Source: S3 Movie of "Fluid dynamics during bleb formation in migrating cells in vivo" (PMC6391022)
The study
The authors film primordial germ cells inside living zebrafish embryos. These cells migrate using blebs, rounded protrusions of the plasma membrane that detaches from the underlying actomyosin cortex. The authors ask where the material that fills a bleb comes from, using volume measurements, maps of cytoplasmic flow and tests of aquaporin water channels.

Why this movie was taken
It shows the two wild-type cells used to compare volume measurements from two software packages, Imaris and ICY. Embryos were about 12 hours post fertilization, imaged at 25°C by spinning-disk confocal (63x). The germ cells carried mCherry on the plasma membrane and GFP in the cytoplasm; both signals were combined for volume rendering. Each stack had 13 slices 2 µm apart, one stack every 5 s. The movie shows 3D reconstructions, seen here as yellow surfaces (probably Imaris; the colour is not explained). Left: Cell-1; right: Cell-2. The clock runs from 00:00 to 00:55 (min:s). Scale bars 5 µm, with a different magnification in each panel.

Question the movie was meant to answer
How does the shape of each cell change over about one minute, and does its total volume change when blebs form?

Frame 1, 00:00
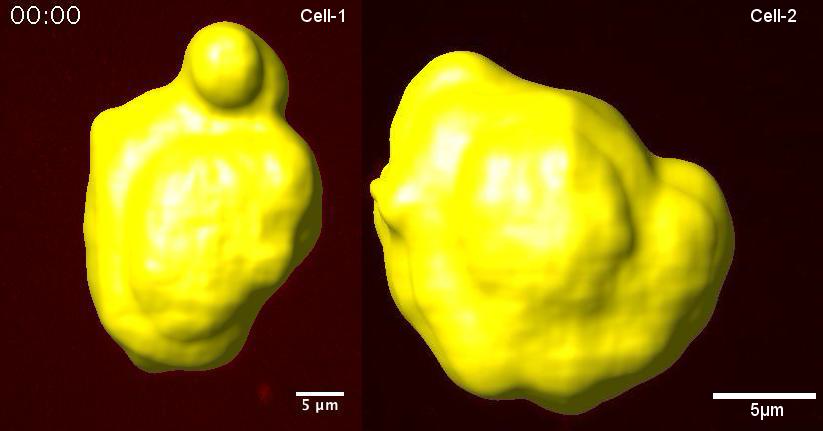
These are two primordial germ cells, each migrating inside a zebrafish embryo. Beneath the plasma membrane of such a cell lies a contractile actomyosin cortex, which myosin keeps under tension, pressurizing the cytoplasm. From other work, a bleb starts where the membrane detaches from this cortex or the cortex breaks. Cytoplasm pushes the freed membrane outward within seconds, then a new cortex assembles under it and can stall or retract the bulge [PMC3989058]. In migrating germ cells, blebs concentrate at the leading edge.

The experiment asks what fills the bleb. If cytoplasm is simply redistributed, the rest of the cell should give up what the bleb gains and total volume should hold; water entering through the membrane, for instance via aquaporins, could instead swell the whole cell.

Both cells already look active. Cell-1 carries a smooth, rounded protrusion at one end, set off from the elongated body by a constriction, as expected of a bleb. Cell-2 has a broad lobe bounded by a cleft, another blunt bulge, a tiny pointed projection on the side opposite the lobe, and a low dome about 9 µm across on the body facing the viewer. The lobe is probably a bleb too. The dome could be an old bleb or simply the rounded top of the body, since slices 2 µm apart can leave a shelf-like rim. The rendered surface hides the cortex, and one time point cannot tell what is growing or retracting.

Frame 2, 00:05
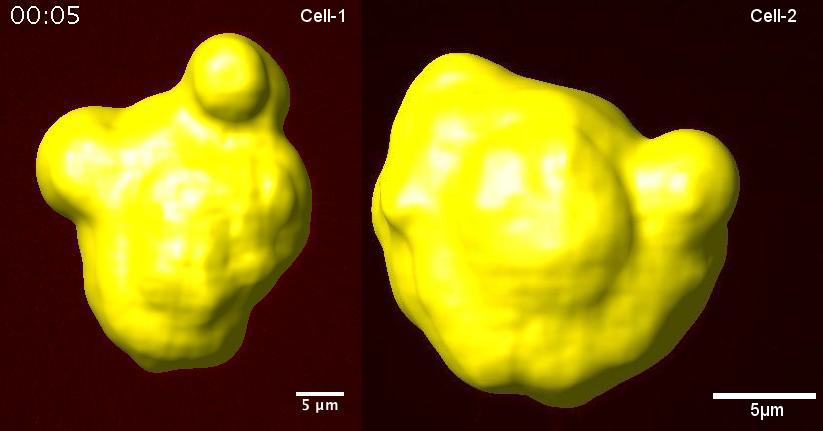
Cell-1 has inflated a new bleb within one 5 s interval. The shoulder beside its older protrusion, only a blunt corner before, now bulges between 5 and 6 µm outward as a smooth dome with a pinched base, so its edge advanced at roughly 1 µm/s. The scale bar on another rendering of this same cell (S1 Movie) makes it about a quarter smaller, so Cell-1's distances here may be upper values. Either way, that speed and roundness fit pressure-driven flow of cytoplasm under membrane freed from the cortex, rather than slower actin polymerization. The older protrusion keeps its form while its tip draws back about 1 µm, so it is no longer expanding; a rebuilt cortex may be holding it. The opposite flank also pulls in about 1 µm, as expected if the body supplies the cytoplasm, though one view cannot establish that total volume held.

In Cell-2, part of the broad lobe swells into a rounder knob, advancing about 1.5 µm beside the cleft while the rest of the lobe draws in slightly. This is probably a secondary bleb, fed at least partly from the lobe. The tiny projection on the opposite side has flattened away.

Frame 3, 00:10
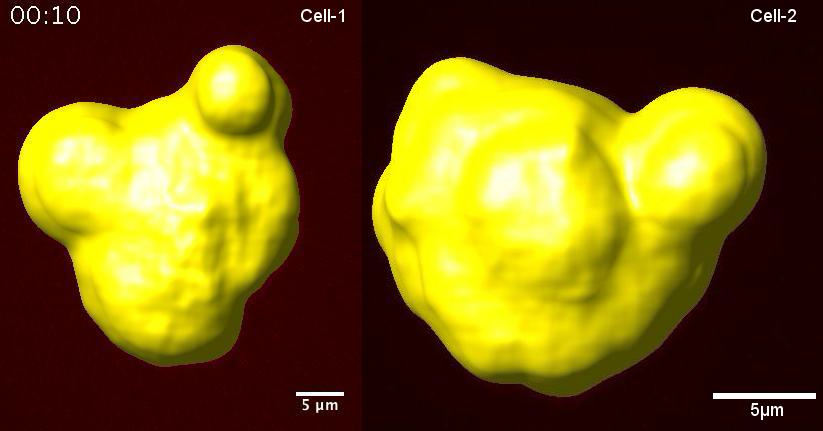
Both cells keep pushing cytoplasm into the blebs they had begun, while other parts of each cell shrink. Cell-1's new bleb is slowing: its front gains about 2.5 µm in these 5 s, less than half its earlier advance, and its base widens as it broadens. Slowing is expected as local pressure falls, membrane tension rises or a new cortex starts to form, though the rendered surface cannot separate these. The older protrusion's tip retreats another 1 µm or so, yet its rounded cap stays about 7 µm wide and the body margin at its neck moves back with it. Much of this retreat is therefore that whole end of the cell shortening, rather than the protrusion emptying. The opposite flank withdraws a similar distance, consistent with cytoplasm moving from this end and flank into the bleb.

Cell-2's knob grows faster than before, advancing about 2 µm and swelling from roughly 5 to nearly 7 µm across. It is now clearly a bleb, and the cell's main protrusion. The far side of the body draws in by only about 0.5 µm, but a small retreat over a large surface could supply much of the bleb. Constant volume still needs the measurements.

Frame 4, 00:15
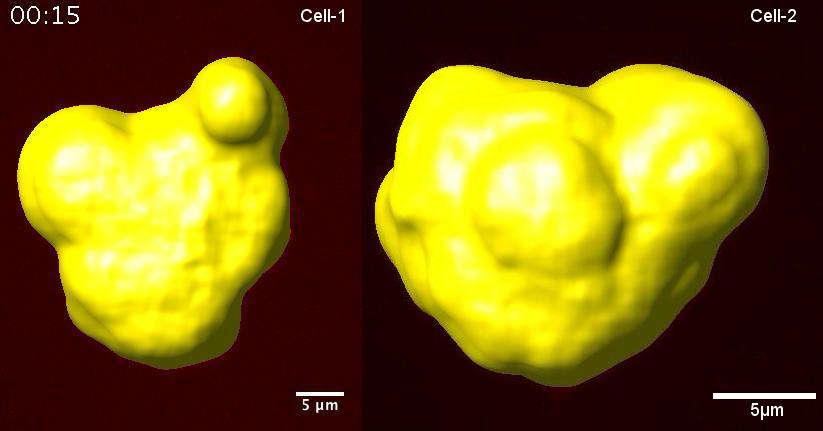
Both cells have stopped extending the fronts of their blebs, yet they still push membrane outward elsewhere. In Cell-2, the bleb's outer tip barely advances, but its side facing the cleft swells by about 2 µm, turning the round knob into a broader lobe and partly filling the cleft. Probably the tip is now restrained, by new cortex or membrane tension, while membrane peels from the cortex at the bleb's edge or a second bleb starts there. The dome on the body beside it, present since the first frame, has a crisper rim but has narrowed from about 9 to 8 µm, so it is not expanding; the 2 µm slices make its height uncertain.

Cell-1's new bleb has stalled, while the lower flank, some way behind its base, bulges nearly 2 µm, perhaps as a new bleb starts there. The older protrusion's tip retreats another 1 µm or so and the opposite flank draws in similarly. In Cell-2, the far side and the other blunt bulge withdraw about 0.5 µm. These paired gains and losses again favour cytoplasmic redistribution, without excluding a small volume change.

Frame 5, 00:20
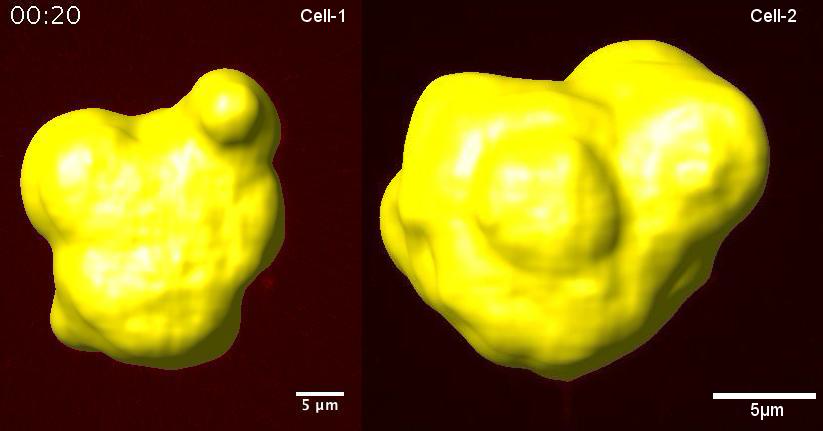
Cell-2 keeps enlarging its bleb sideways while the outer tip stays stalled. The cleft-facing side rises another 1.2 µm or so and pushes the cleft about 1 µm toward the neighbouring blunt bulge. Growth confined to one side of a stationary tip strengthens the idea that the tip is restrained while membrane beside it is still free, or still peeling from the cortex. The blunt bulge and the far side of the body again draw in by 0.3 to 0.5 µm. The dome on the body persists without spreading, so it is not clearly an expanding bleb.

Cell-1 sharpens the swelling that began on its lower flank 5 s ago into a small, distinct bulge, moving out about another 2 µm. It is probably a new bleb at a local weakness in cortex attachment. Meanwhile the older protrusion's tip retracts about 1.2 µm and its rounded cap now shrinks, so it is probably emptying, and the stalled bleb recedes slightly. Retraction in one place alongside expansion in another fits internal transfer of cytoplasm, though outlines alone cannot prove constant volume.

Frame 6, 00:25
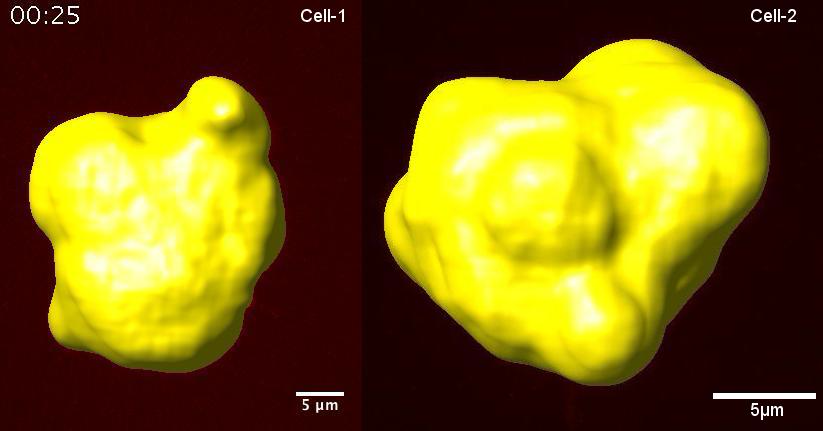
Cell-2 has opened a new bleb on the far side of its body, the region that had been drawing in. Within 5 s a smooth, rounded knob about 4 µm across rises there, mostly on the viewer-facing surface, and pushes the nearby outline out by 1 µm or more. Internal pressure has probably found a second weak point in membrane-cortex attachment, now that the main bleb has stopped expanding. That bleb holds its outline rather than retracting, so it is not an obvious donor. The neighbouring dome becomes smaller, now between 6 and 7 µm across, and flatter, and the blunt bulge draws in by about 0.3 µm. The dome may therefore be a bleb that is retracting, returning cytoplasm close to where the new one grows.

Cell-1 shows no clear new bleb in this view, although S1 Movie, which renders the same cell from another angle, shows a small cap beginning to rise on its viewer-facing side. Its older protrusion and its stalled bleb each withdraw about 1 µm, probably as rebuilt cortex contracts. The small lower-flank bulge barely advances, while adjacent body margins creep outward by up to 1 µm, so cytoplasm may be returning to the body.

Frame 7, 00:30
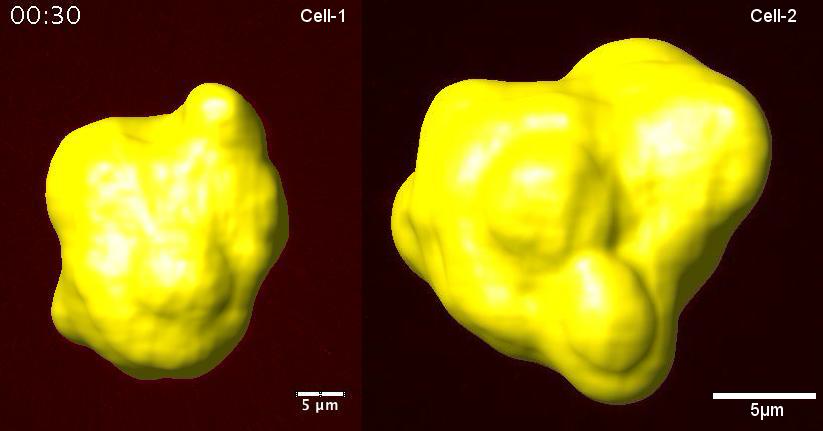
Cell-2 is still driving cytoplasm into the bleb it opened on the far side of its body. The knob lengthens by about 1 µm, to roughly 6 µm, and gains a sharply defined rim, while the cell margin beneath it moves out by just over 1 µm. The rounded knob now sits on a broader bulge, as if a second bleb had formed on the first or membrane had detached in two steps; slices 2 µm apart can also make such a shelf. The main bleb again holds its outline, and the blunt bulge and small side lobe draw in by 0.2 to 0.4 µm. The dome on the body remains distinct and barely changes in width, so its slow narrowing has paused.

Cell-1 retracts its stalled bleb faster, by nearly 2 µm, and its older protrusion by nearly 1 µm. Meanwhile its body advances about 1 µm at the opposite end and rises into a rounded swelling facing the viewer. S1 Movie, an angled rendering of the same cell, shows the small cap of 5 s ago now enlarged into a round dome there, so the swelling is very probably a new bleb. Probably rebuilt cortex is contracting the old blebs and sending cytoplasm into the body and this bleb.

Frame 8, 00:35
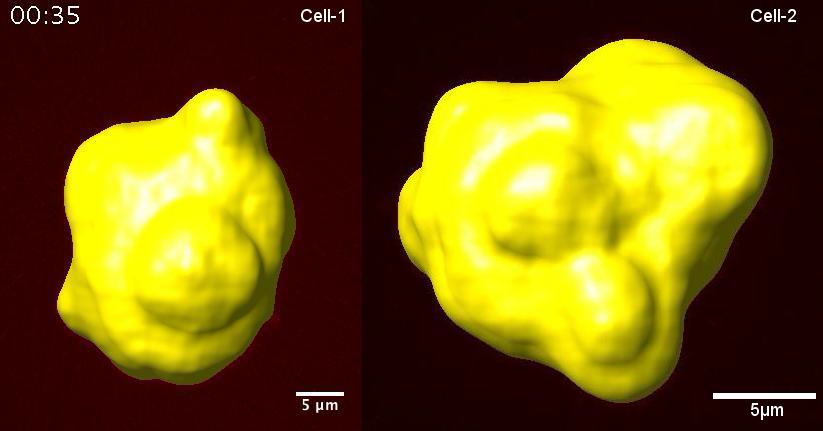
Cell-1 has inflated a large bleb from the surface facing the viewer. The swelling of 5 s ago is now a smooth dome about 14 µm across by its own scale bar, with a sharp rim around much of its base. Membrane has probably detached over a broad patch of cortex, letting cytoplasm push it outward. The body flank beside the dome also moves out by about 2 µm, so the expansion reaches the visible margin. The body margin beside the small older protrusion draws in by up to 2 µm, more than the roughly 0.5 µm drift of the whole cell, and could supply some of that cytoplasm. The dome's height is hidden in this view, so the outline cannot show whether gain and loss balance.

Cell-2 has nearly stopped expanding its far-side bleb: the knob shortens slightly, to between 5.5 and 6 µm, while its outer margin shifts by only about 0.3 µm. The dome on its body gains a sharper lower edge but does not widen, so there is no sign that it is swelling again. Its main bleb holds its outline.

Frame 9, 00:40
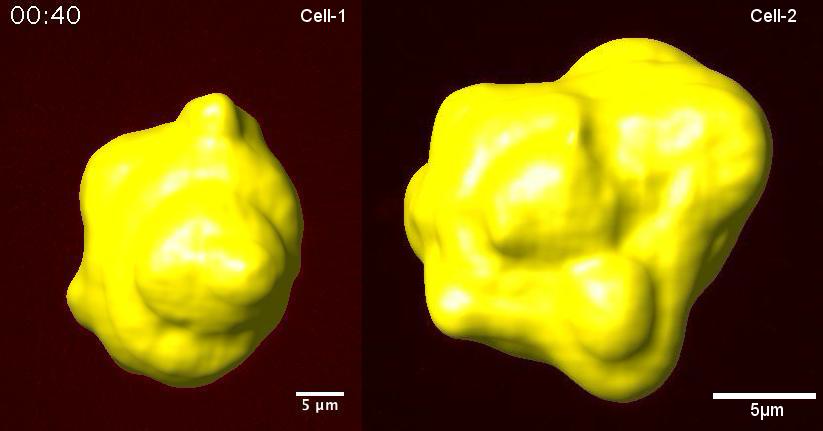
Cell-1 is inflating its large bleb unevenly. The dome facing the viewer now divides into two lobes across a shallow groove, and the one nearer the cell's flank swells outward by about 1.5 µm beyond the cell's overall drift of nearly 1 µm. S1 Movie, an angled rendering of the same cell, shows this lobe as a distinct smaller bleb budding from the dome's edge. Probably the cortex is re-forming under part of the dome while membrane stays free, or keeps peeling, on the other side, much as in Cell-2's main bleb earlier. The opposite body flank withdraws about 1 µm beyond that drift and the older protrusion narrows as its tip draws back about 0.5 µm, so both could supply the growing lobe.

Cell-2 pushes out a blunt new corner between its small side lobe and far-side bleb, advancing about 0.8 µm, probably a small bleb starting. The side lobe draws in 0.3 µm, but the far-side knob hardly changes, so it is not an obvious donor. The main bleb still holds its outline. The dome's edge facing it sharpens while the dome stays about 6 µm across, so it is not expanding.

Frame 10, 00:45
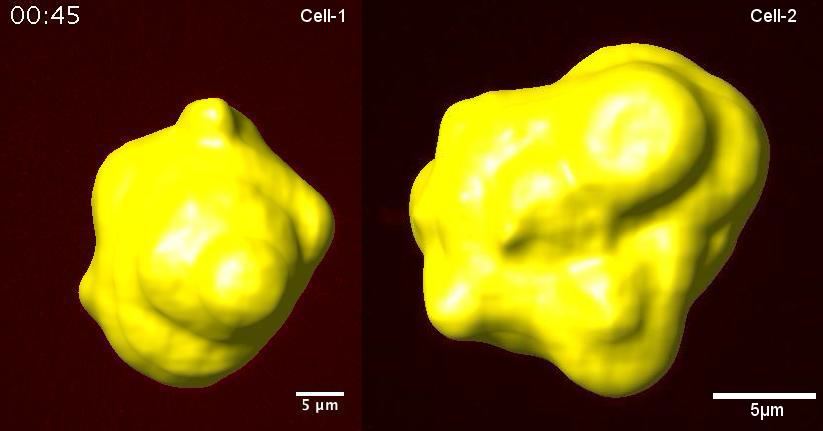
Cell-2 has inflated a new bleb while two older bulges collapse, the clearest exchange so far. A smooth dome about 6 µm across rises from the viewer-facing side of its main bleb within 5 s. Meanwhile the dome on the body flattens, leaving a creased hollow, and the far-side knob loses its rounded cap. Their fast flattening supports reading both as blebs. Probably membrane has freed from the cortex at a new site, and cytoplasm flows there from the older bulges, pushed by contracting cortex or drawn by the pressure drop. Most of the outline holds or draws in by 0.2 to 0.4 µm, with no sign of general swelling, though coarse depth sampling hides the balance.

Cell-1 opens a separate bleb on its flank, advancing over 3 µm, while the opposite flank and its small bulge retreat about 1.3 µm. Part of that is probably drift. The growing lobe of its large bleb rounds into a knob about 7 µm across, like a bleb upon a bleb.

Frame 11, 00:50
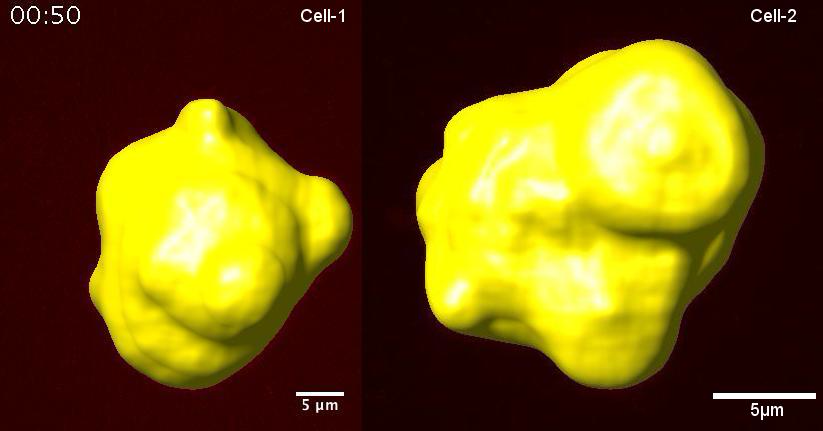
Cell-2 keeps inflating the bleb that opened on its main bleb. The dome spreads from about 6 to 8 to 9 µm across, its rim advancing about 2 µm toward the leading side until it covers most of the older bleb. Membrane is probably peeling from the cortex at that edge. The older bleb's exposed margin draws in by about 0.3 µm, and the opposite end and far side of the body by similar amounts, while the far-side knob has disappeared into a smooth surface. Its loss completes the collapse seen earlier, consistent with cytoplasm flowing across the cell into the new bleb.

Cell-1's flank bleb advances about another 2 µm, slower than before, and gains a narrower neck. The small bulge opposite withdraws about 1 µm, and the knob on the large bleb loses its sharp rim on the side facing the new bleb, so it may be draining nearby. The depth of these domes remains uncertain, so only volume measurements can test the balance.

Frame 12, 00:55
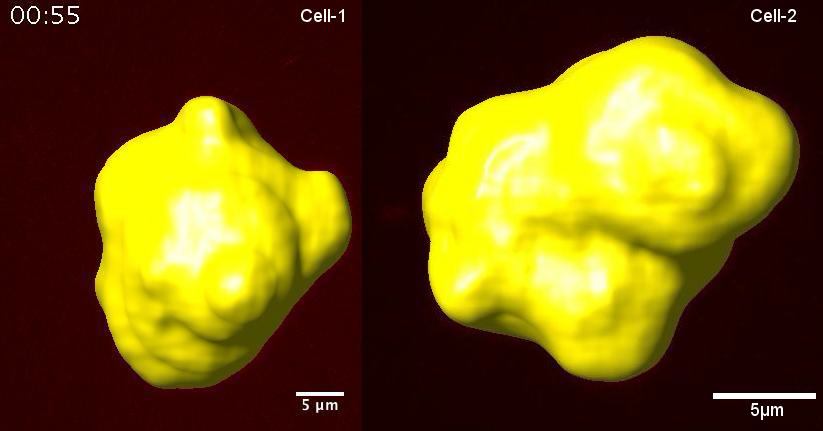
Cell-2 drives its newest bleb past the edge of the older one. A smooth, broad lobe now bulges beyond the former cell margin by about 1.7 µm, while the bleb's lower rim advances about 1 µm over the cleft. A smaller raised knob stays behind on the viewer-facing side with its own rim. Probably membrane keeps peeling from the cortex at the leading side while the first-inflated part becomes restrained. The opposite end and the tip of the blunt bulge draw in by 0.3 to 0.4 µm, and the body surface beside the cleft becomes creased, as expected if it supplies cytoplasm.

Cell-1's flank bleb stalls and its tip blunts. The lower lobe of its large bleb shrinks to a smaller knob amid wrinkled surface, probably as cortex rebuilds and contracts.

Through the minute, neither cell swelled all over; gains were usually paired with losses elsewhere. That fits the study's measured conclusion that total volume stays constant and cytoplasm is redistributed, though these surfaces alone cannot prove it.

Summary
Blebs form when cytoplasm pressurized by actomyosin pushes out membrane freed from the cortex; a rebuilt cortex can then stabilize or retract them. The cortex is not labelled here, so those steps are inferred.

Cell-1 inflated a shoulder bleb by 00:05. It stalled at 00:15 and retracted by 00:30, while the end carrying the older protrusion shortened and, from about 00:20, that protrusion's cap shrank. A smaller lower-flank bulge (00:15–00:20) preceded a viewer-facing bleb, which was swelling at 00:30, large at 00:35, two-lobed at 00:40 and shrinking at 00:55. A separate flank bleb grew from 00:45 and stalled by 00:55.

Cell-2 turned part of its initial lobe into a main bleb (00:05–00:10), which widened after its tip stalled (00:15–00:20). A far-side bleb rose at 00:25, peaked near 00:30 and lost its cap by 00:45. By then, a new bleb was growing on the main bleb; it passed the old margin at 00:55. Body surfaces often drew in as blebs grew, consistent with cytoplasm moving within each cell.

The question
The movie answers the shape part clearly and the volume part only partly. Each cell changed shape repeatedly within 5–15 s: Cell-1 at 00:05–00:20, 00:30–00:40 and 00:45–00:55; Cell-2 at 00:05–00:20, 00:25–00:30 and 00:45–00:55. Neither swelled all over, and most gains came with retreats elsewhere, clearest in Cell-2 at 00:45. Cell-1's outlined area fell by about 15% from 00:00 to 00:40 while a bleb rose toward the viewer, and Cell-2's fell by about 8% from 00:40 to 00:50 for probably the same reason, so outline is not volume. With no volume values, one view and 2 µm slices, modest water entry or loss could be missed. Cell-1's scale is also uncertain: S1 Movie shows the same cell with a bar that makes its lengths about a quarter smaller. The published measurements, not these surfaces, support constant volume.

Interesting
1. Blebs grew on or beside stalled blebs (Cell-2, 00:15–00:20 and 00:45–00:55; Cell-1, 00:40–00:45, also visible from another angle in S1 Movie). Cortex may rebuild unevenly, leaving weak edges. I am confident of the growth, moderately of the cause; fixed rims alone are weaker evidence, because shelf-like rims also persist on a cell with dominant-negative ROK (S2 Movie). Test: image membrane with labelled F-actin and ezrin, and alter cortex attachment.

2. Cell-2's dome and far-side knob collapsed as a distant bleb inflated (00:45–00:50). Blebs may compete for shared cytoplasm and pressure. However, the dome had narrowed from about 9 to 6 µm since 00:00 and the knob had stopped growing by 00:35, so both may have been retracting already and the timing may be coincidence. Confidence is low. Test: map cytoplasmic flow in 3D, or locally ablate cortex and look for shrinkage elsewhere.

3. Cell-2 kept its main bleb and built on it, whereas Cell-1 blebbed at scattered sites. They may differ in polarity: Cell-2 reinforcing a front, Cell-1 perhaps tumbling, the phase from which these cells repolarize [PMC8260996]. Confidence is low, with two cells and one minute. Test: track longer with polarity and chemokine-signalling reporters, and compare cells lacking Cxcl12a guidance.

